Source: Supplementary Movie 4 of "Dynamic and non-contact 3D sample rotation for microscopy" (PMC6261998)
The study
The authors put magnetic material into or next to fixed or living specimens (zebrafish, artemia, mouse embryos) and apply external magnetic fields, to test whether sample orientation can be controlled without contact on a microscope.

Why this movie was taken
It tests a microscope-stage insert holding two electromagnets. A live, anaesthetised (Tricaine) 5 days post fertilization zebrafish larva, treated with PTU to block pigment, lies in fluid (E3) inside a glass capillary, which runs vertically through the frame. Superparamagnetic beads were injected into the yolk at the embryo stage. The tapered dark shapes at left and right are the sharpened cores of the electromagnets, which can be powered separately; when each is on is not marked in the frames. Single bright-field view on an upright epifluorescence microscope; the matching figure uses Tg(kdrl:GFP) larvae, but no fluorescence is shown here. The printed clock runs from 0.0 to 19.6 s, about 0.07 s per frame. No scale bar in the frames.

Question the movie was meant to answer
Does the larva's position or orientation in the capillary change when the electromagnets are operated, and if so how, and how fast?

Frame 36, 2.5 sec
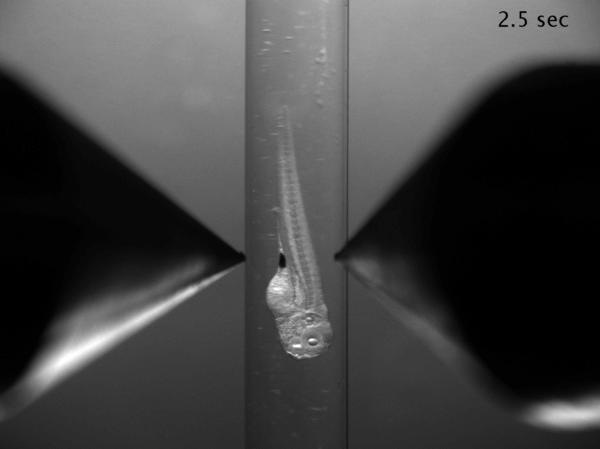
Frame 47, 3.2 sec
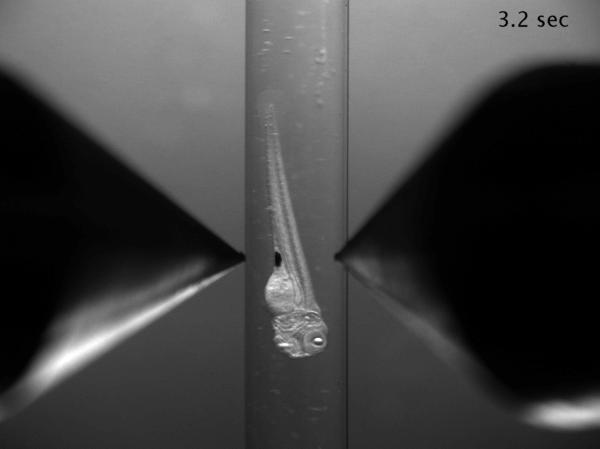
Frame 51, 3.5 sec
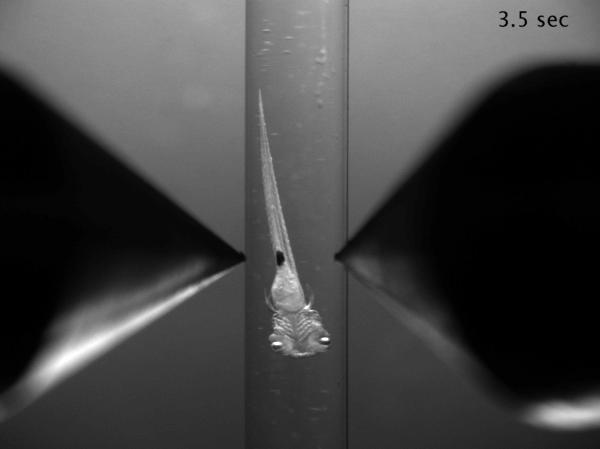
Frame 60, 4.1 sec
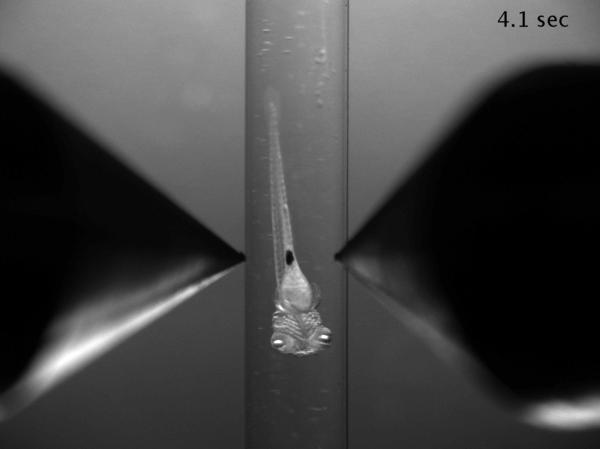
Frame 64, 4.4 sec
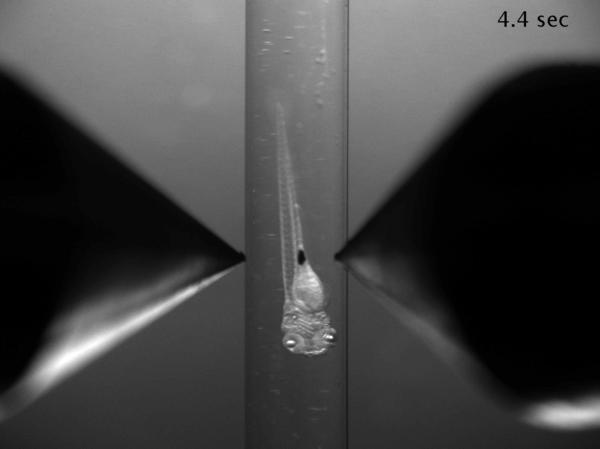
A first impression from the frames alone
The first reversal begins by moving the wrong way, toward the left core. From about 2.5 to 3.4 s the clump shifts slightly toward the left core and the tail swings that way while the larva rolls from profile to belly-on. Only afterwards do the beads move right. The second reversal shows no such countermovement. The poses near 3.2-3.4 s also resemble those at 17.9-18.2 s, soon after the larva was towed left. Inference: the left magnet, or both, may have lifted the beads first, with the right magnet then taking over, so the first reversal could be a two-step sequence and not one rightward pull. Passive rolling on curved glass could also shift the trunk left.

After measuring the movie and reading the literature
Larva swings left before being pulled right
In one of the two turns in this movie, a bead-loaded zebrafish larva first drifted left and rolled belly-up before it was dragged to the right; the movie cannot show which magnet caused this.

First, what could not be tested: the frames do not say which magnet was on, and no current log is published. The cause is therefore inference, from one larva and two reversals, only one of which shows the effect.

The movement itself is real. The bead clump, nearly still for 25 frames, starts left at frame 26 (about 1.75 s) and shifts 5.9 px by frame 47, against noise of about 0.02 px. The tail and trunk go further, 18-27 px by frame 52, as the larva turns belly-up, pivoting near its head. Cores and capillary flecks stay still, which excludes stage drift. In the second reversal the clump goes straight to its destination, although tail and back make a small countermovement.

The reader suggested that the left magnet, or both, acted first. On rechecking, I find this somewhat more likely than a single rightward pull, but not shown. The centre of the fish's whole outline starts at the tube's mid-line and moves 10-17 px left of it before turning at frame 52; the second reversal shows only 0.3-1.6 px of drift in its corresponding early stage. Settling toward the lowest line of the tube does not predict that overshoot. The outline narrows as the fish rolls, so the distance is approximate.

Several measurements go against a simple hand-over. The clump turns at frame 47, but the trunk only at 51-53. At frames 97 and 252, clump and nearby trunk turn nearly together. The early turn of the clump coincides with the fastest rolling, so it probably marks the roll and not a switch. Any hand-over would fall near frame 52, yet the clump's speed rises only modestly there. Contact between tail and glass could also produce that kink. Late settling poses resemble the early ones, up to r = 0.95, but probably show a shared path on the glass and do not identify a magnet.

I put left-first or both-on at about 45%, an unchanged drive with roll and glass contact at about 35%, and sliding, larval motion or other causes at the rest.

The paper describes translation and rotation toward one powered magnet; Fig. 2 shows end poses only, and the supplementary kymographs are of embryos. The nearest paper opened is the source itself. What remains as new is a measured leftward start in one reversal, a modest detail for users who must predict a sample's path. Movies 3 and 5 cannot test it. Logged left-only, right-only and both-on pulses from one pose would decide.

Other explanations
(1) Right magnet alone, or an unchanged combination, with roll and glass contact sweeping the back left: about 35%. For: clump turns during the fastest roll, eye separation 27 to 47 px in frames 45-50, while the trunk continues left; tail contact with glass could make the kink at 51-53; back and tail also move slightly against the tow in the second reversal; the text describes one magnet per turn. Against: the whole centroid moves left past mid-line, and the second reversal has only -1.6/-0.3 px of drift; a right-only pull needs glass to supply the leftward reaction, untested.
(2) Passive sliding on curved glass after unloading: about 12% as main cause, may contribute. For: trunk near the yolk starts right of mid-line. Against: silhouette centre already at mid-line and overshoots.
(3) Larva's own movement, flow or an unseen manipulation: about 7%. Against: Tricaine, stiff smooth motion, static flecks and cores.
(4) Tracking or display artefact: under 1%; visible in kymographs.

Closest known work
PMC6261998 (opened, source) is nearest: same movie, reports translation plus rotation toward the powered magnet, and two-magnet intermediate orientations in embryos. Left as new: the measured leftward start in 1 of 2 larval reversals. PMC7892888 (opened, passages only): contactless acoustic rotation of zebrafish larvae; no magnets; no such start in the passages read. Abstracts only: PMC10944478 (ultrasound reorientation of larvae), PMC10290129 and PMC4366818 (magnetic bodies rolling on surfaces, artificial). Five searches gave no report of a retrograde start.

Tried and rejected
My first reading favoured one unchanged drive because clump and trunk turn at different times. The whole-silhouette test went against it, so I lowered it. Mirror-pose matching gave at most 0.47 (frames 84-110) and 0.73 (205-245) and depended on the mirror axis. Frames 84-97, where clump and tail move toward the near right core, are not used as evidence because their magnet state is also unknown. Core, background and reflection brightness gave no on/off signal. First trunk centroid jumped at frames 47-49 and was replaced. Eye detection is wrong before frame 27, and the eye midpoint gave no usable turn time. Movie 5 bead tracking picked up shadows and was dropped. Movie 3 is a hand-held magnet on embryos.

